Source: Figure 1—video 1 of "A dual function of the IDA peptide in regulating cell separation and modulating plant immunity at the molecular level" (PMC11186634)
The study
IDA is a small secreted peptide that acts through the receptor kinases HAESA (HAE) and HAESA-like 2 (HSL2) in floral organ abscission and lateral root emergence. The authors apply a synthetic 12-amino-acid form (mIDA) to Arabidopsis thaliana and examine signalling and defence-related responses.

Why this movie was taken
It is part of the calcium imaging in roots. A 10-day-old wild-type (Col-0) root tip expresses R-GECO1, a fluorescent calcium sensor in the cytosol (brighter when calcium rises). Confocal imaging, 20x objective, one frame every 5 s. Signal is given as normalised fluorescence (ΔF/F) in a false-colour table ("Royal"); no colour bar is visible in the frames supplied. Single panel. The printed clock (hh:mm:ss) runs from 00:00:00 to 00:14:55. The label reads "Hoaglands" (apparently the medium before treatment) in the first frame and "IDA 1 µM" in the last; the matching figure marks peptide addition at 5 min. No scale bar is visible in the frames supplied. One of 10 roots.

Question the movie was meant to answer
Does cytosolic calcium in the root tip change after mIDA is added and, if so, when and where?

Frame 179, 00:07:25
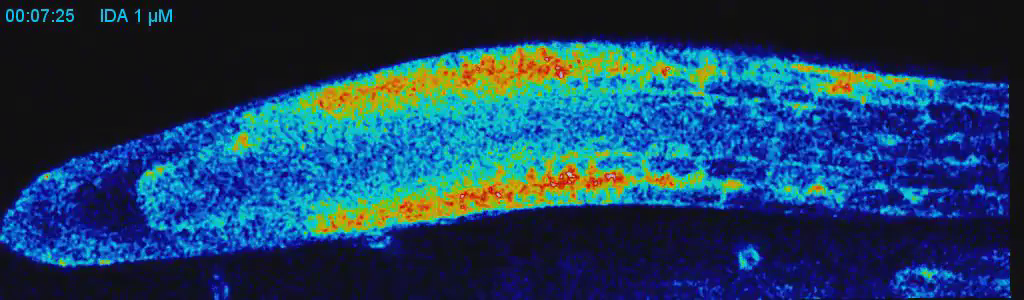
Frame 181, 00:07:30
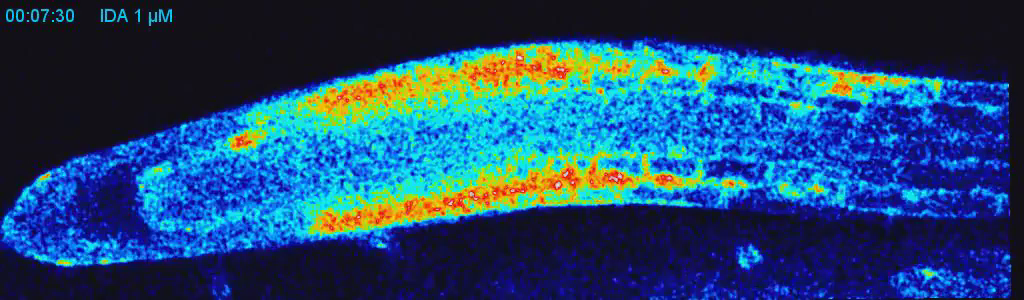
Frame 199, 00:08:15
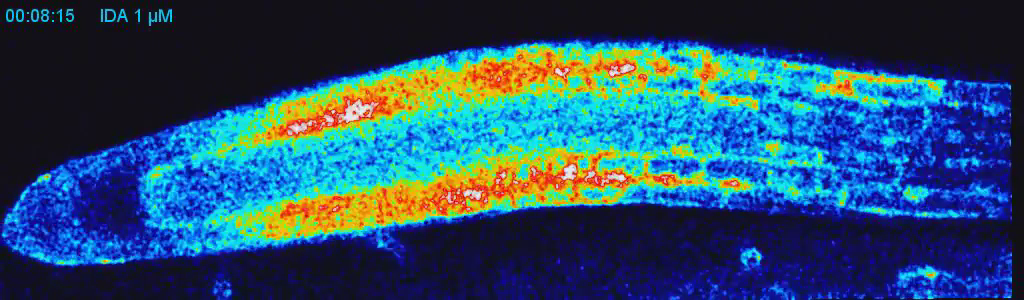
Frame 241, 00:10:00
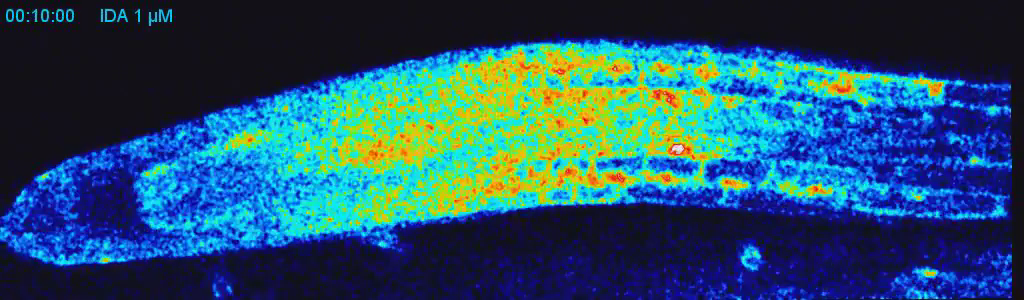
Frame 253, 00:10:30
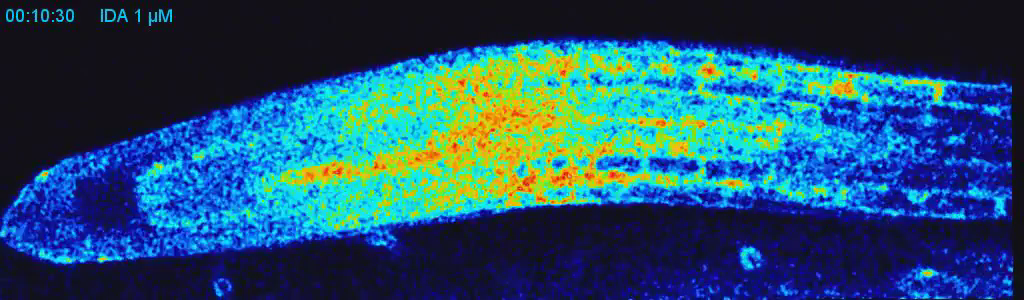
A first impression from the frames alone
The same few outer meristem cells fire three times after peptide, with a longer second gap. R-GECO1 rises strongly at one site from about 7:25, again from about 9:10 and again from about 12:15. By the third event most neighbours have recovered and stay quiet. The site shows no comparable event in the pre-peptide frames. The gaps are roughly 105 s and 185 s, so the interval may be lengthening, though two gaps cannot establish a trend. Inference: these cells may keep receptor signalling active, have stronger calcium-release feedback, or be at a special stage such as division. A damaged cell or chance is also possible.

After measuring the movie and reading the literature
One small root-cell patch fires calcium three times
In one root given the IDA peptide, a patch of a few neighbouring cells near the tip pulsed with calcium three times and then fell silent, but at least one other spot in the same root also re-fired and no untreated root was available for comparison.

Calcium rises in this root tip as two broad waves after mIDA is added at 5 min. The first reader saw one small patch of outer meristem cells light up three times. The pulses are real. The explanations offered for them cannot be tested here: there is no mock-treated root, receptor mutant, cell outline or second mIDA root among the supplied movies.

The patch is about 30 by 13 pixels. It is flat before the peptide, never above 2.1 SD, then peaks at 7:40 (36 SD), 9:25-9:55 (about 23 SD) and 12:20-13:00 (about 18 SD), and ends at its starting level. Drift is under one pixel. The later two footprints lie 97-100% inside the first, wider one. Onsets are 101 s and 181 s apart. The third pulse crosses the patch from the shootward end in about 25 s, whereas the first began nearer the tipward end, so a single fixed pacemaker cell is not needed.

Several measurements narrow the claim. The patch is the only three-pulse site in the apical part (8 of 724 overlapping windows, all there), but not in the whole root: a region of inner cells farther up also re-fires, and at a low threshold 21 windows elsewhere pass. The patch does not fire ahead of the wave: the layer outside it is as early. Calcium does not return to baseline between pulses one and two, and pulse two coincides with the tissue's second wave. Only the third pulse is clearly separate from the waves.

Damage is unlikely: the baseline is unchanged and, in what appears to be the same root later, the patch responds to ATP with its neighbours. The flg22 movie is not a clean control, because that root drifts and its traces ripple on a plateau.

The paper says the second wave continues 'with Ca2+ spikes', and its Figure 1a heat map contains a small dash that my average of the movie reproduces. The same map, to +15 min, shows no visible fourth dash, so a lengthening rhythm is not supported. Whole seedlings also show two to three humps after mIDA and none after inactive peptide, so multi-phase calcium is ordinary for this peptide.

The nearest paper opened reports single, cell-autonomous spikes in untreated meristems, about five cells per hour with no repeats. What remains new is one site, in one root, that pulses three times. A chance third spike on top of two waves is not excluded. Per-cell traces in the other nine roots and in mock-treated roots would decide it.

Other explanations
1. Pulses 1 and 2 are just the two known tissue waves; only pulse 3 is separate. For: timing matches both waves; pulse 1 arrives with the front. Against: pulse 2 is stronger here than in flanking windows (0.37 against 0.16 and 0.20) and stops at x 266. About 55%; compatible with the best reading, and it reduces 'fires three times alone' to once.
2. Spontaneous growth-related meristem spike. For: about five cells per hour in untreated roots, mean 39.5 s. Against: one spike per cell there, no repeats; nothing at this site in 7 min. But if rival 1 holds, pulse 3 alone could be such a spike. About 20%.
3. Damaged cells. For: local and repeated. Against: baseline unchanged (-0.003), normal ATP response. About 10%.
4. Triggering from inner cells. For: (295,153) rises at 11:55, before pulse 3. Against: in pulse 2 the site (9:05-9:15) precedes that patch (9:25). About 10%.
5. Drift, focus, duplicated frames or display. Against: drift <1 px, stable baseline, fixed footprint. Out-of-plane cells cannot be fully excluded without outlines. Under 5%.

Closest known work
Nearest opened: PMC6814746 (passages). Same: sparse, brief, cell-autonomous calcium spikes in Arabidopsis root meristem, seen in the cytosol too. Differs: untreated, nucleus-initiated, one spike per cell, 'no multiple spikes per cell were observed'. Left as new: repeated pulses at one small multicellular site during an IDA response, n = 1.
PMC10112680 (passages): CNGC15 mutant reduces the number of meristem cells with nuclear spikes; no repeated firing in the passages read.
PMC11349659 (passages): gave only the title of Breiden et al. 2021 (CLE40, 'highly localized Ca2+ transients' in root meristems). That paper was not found and not read; it may be a closer precedent.
PMC12187931 (not opened): wound calcium waves in roots. PMC13150291 (not opened): spontaneous oscillations in guard cells.

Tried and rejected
Drift, duplicated frames and baseline change: rejected. Site as the only re-firing place in the root: rejected, (650,123) also re-fires, and at the lowest threshold 21 windows elsewhere. Site firing ahead of the wave: rejected, the outer layer is as early. Fixed pacemaker cell: not supported, start end differs between pulses 1 and 3. Inner patch as consistent trigger: order reverses. Lengthening intervals or lasting oscillation: not supported. flg22 as a clean negative: rejected, many windows pass the scan and the root drifts. Possible pre-peptide spot at about -4 min in the published heat map: nothing at the site in the movie; a debris explanation was not established. First flg22 scan failed for memory, then gave 22 of 711 tiles with two or more peaks, 3 with three, counting pre-treatment peaks.

